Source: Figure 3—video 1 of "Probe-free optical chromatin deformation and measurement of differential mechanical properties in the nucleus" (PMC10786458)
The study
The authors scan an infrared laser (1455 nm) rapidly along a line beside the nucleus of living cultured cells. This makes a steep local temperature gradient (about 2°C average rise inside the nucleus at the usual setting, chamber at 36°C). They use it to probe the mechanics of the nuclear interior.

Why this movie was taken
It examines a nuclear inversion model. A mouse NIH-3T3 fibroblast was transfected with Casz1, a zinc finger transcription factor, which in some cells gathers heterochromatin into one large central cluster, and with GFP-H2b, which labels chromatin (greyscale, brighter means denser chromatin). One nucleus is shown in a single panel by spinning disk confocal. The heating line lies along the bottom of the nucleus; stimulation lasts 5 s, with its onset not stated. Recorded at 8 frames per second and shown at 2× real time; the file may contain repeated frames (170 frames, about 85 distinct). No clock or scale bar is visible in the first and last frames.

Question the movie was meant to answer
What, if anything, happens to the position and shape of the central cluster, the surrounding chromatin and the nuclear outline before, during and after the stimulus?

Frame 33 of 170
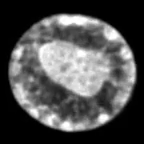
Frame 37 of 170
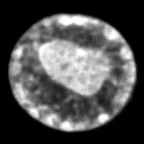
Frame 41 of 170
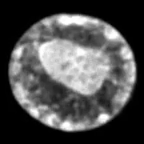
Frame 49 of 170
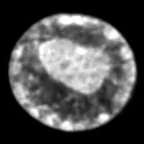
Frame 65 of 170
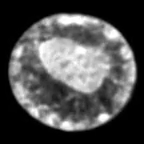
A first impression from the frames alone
The creep is bounded and recovers fully inside the nucleus, which fits a finite, rim-anchored network better than a free polymer or a droplet in a viscous medium. The frames show the cluster leaving the heating line, slowing to a near plateau and reversing abruptly. By the last frame it has recovered about 90 percent, and the remainder matches the residual shift of the whole outline. According to the notes, half the advance took about 0.5 s of a 4.5 s push. A scale-free power-law creep with that half-time (exponent near 0.3, my estimate) would, by linear superposition, leave about a quarter of the peak displacement unrecovered 4 s after release. An unconfined Rouse-like response (exponent 0.5) would leave more. The observed internal residual is near zero. The inference is that the chromatin has a true elastic limit, plausibly set by attachment at the envelope, with drag only delaying it. This assumes a step-like, constant force.

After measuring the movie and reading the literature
Pushed chromatin cluster springs back almost completely
In the one inverted nucleus filmed, a large chromatin clump pushed by local heating slows towards a limit and springs back about 97% relative to the nuclear edge, like a damped spring; the source paper already plots this, and nothing here shows that the spring is tied to the rim.

What could not be tested comes first. There is one Casz1 movie, with one 5 s push; no longer push of this nucleus exists, no tether was cut, and the driving force was not measured, though the paper shows that nuclear temperature switches as a square step.

In this one nucleus the central heterochromatin cluster moves away from the heated line, slows and springs back. I tracked it against the nuclear envelope in all 85 distinct frames. It moves 5.05 px in the image and ends 0.50 px from its start, but the outline itself has shifted by 0.40 px. Inside the nucleus the excursion is 4.07 px and 2.6% remains (2-5% depending on the part of the rim used). The first reader's observation is right, except that 'plateau' is too strong: the cluster still creeps at about 3% of its travel per second at release and is still returning when the file ends.

The argument against scale-free creep holds here. A power law fitted to the push predicts nearly 1 px left, against 0.1 px seen; free Rouse creep predicts about 2 px. Bounded models predict the recoil, and two time constants, or an end-held chain or draining gel, do better than the paper's single exponential.

The argument does not carry over to ordinary nuclei. In three conventional nuclei pushed for 10 s, a median of 52%, 50% and 14% remains after 4 s, falling to 0-9% at the end. Whole-cycle fits favour a bounded model in 36 of 36 windows, but a power law fitted to loading predicts the recoil best in 15 of 36, including 9 of 12 in one nucleus. The control shows no response.

Rim anchoring is plausible and untested. Peripheral chromatin stays with the envelope and deformation sits in the inner half of the gap, with strands below the cluster. Compression ahead and dilution behind could give the same recovery without tethers.

Most of this is in the paper. Fig. 3c plots the same bounded creep and near-complete recoil, the heading says 'elastically suspended solid', and the text names fibres to the nuclear border. Fig. 4-supplement 1b shows repeated 10 s pushes of an inverted nucleus, with slow continued rise and near-full return. What is left is an envelope-corrected residual, the power-law rejection and evidence for several relaxation times, all from one nucleus. Bead pushing left large residual strain and single-locus pulling gave t^0.5 motion, so the contrast is of modest interest.

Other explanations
1. Free scale-free polymer, pure power law: in this nucleus predicts 0.95-0.97 px left (about 23% of peak) against 0.10 px. Under 5% here, given linearity and a step force. Not rejected by loading alone in conventional nuclei, where it predicts the recoil best in 15 of 36 windows (median 0.49 left at 4 s against 0.52 seen in Fig1-video1), but it overpredicts the final residual in 36 of 36 (about 0.21 against 0.01-0.09).
2. Droplet in a purely viscous medium: would not return after release. Under 5%, unless a reversed force follows heating.
3. Finite Rouse chain held at its ends, or poroelastic slab (same equation): beats the single exponential with equal parameters (BIC -472 against -385); against, two exponentials do better (-490). BIC ignores correlated residuals, so only the ordering matters. About 35%, as a version of the best explanation.
4. Confinement elasticity (compression ahead, dilution behind, osmotic restoring force, no tethers): for, chromatin on both sides is strained and outline area changes by at most 0.5%. Nothing decisive against. About 35%.
5. Force not step-like: against, Fig. 1d shows nuclear temperature switching on and off as a square step. For, the force itself (for example solute gradients) was never measured. About 10% as a main contributor to the kinetics.
6. Drift, focus or lensing artefact: flat baseline, envelope moves 1 px, stable intensity and sharpness. Under 3%; whole-nucleus shift does explain most of the lab-frame 10% residual.

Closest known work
Nearest: PMC10786458 (source, opened): same nucleus, same creep and recovery, same elastic-suspension reading with fibres to the border. Left as new: an envelope-corrected residual, the explicit power-law rejection for this track, and the poor fit of one exponential.
PMC12706471 (opened at passages): a single locus under constant force moves as t^0.5, Rouse-like (citing Keizer 2022, not opened). Differs: one locus, point force.
PMC3471959 (opened at passages): bead pushing in nuclei; elastic at low frequency with yield; in most cases transcription compartments kept a residual strain of about 0.6 of maximum. Differs: plastic outcome, bead force.
PMC12359041 (opened, first part): simulations where chromatin stiffens the nucleus only when tethered to the lamina. Same idea of rim anchoring; whole-nucleus stretching, simulated.
PMC4490570 (abstract opening only): isolated nuclei without inner-membrane tethers are less stiff; different preparation.

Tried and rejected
Pure power law, free Rouse 0.5 and log creep for this nucleus (fail on the envelope-corrected recoil). Unbounded flow added to two exponentials: joint fit drives it to about zero. Focus, bleaching and drift. Even strain from rim to cluster: not seen. Generalising the fast plateau to conventional nuclei: fails. Generalising the loading-predicts-recoil argument: fails in Fig1-video1 and is split in Fig2-video1. The first run on the other movies crashed on a numerical error and was repeated with a damped solver. Searches on locus pulling, intranuclear beads and condensates gave no closer match.

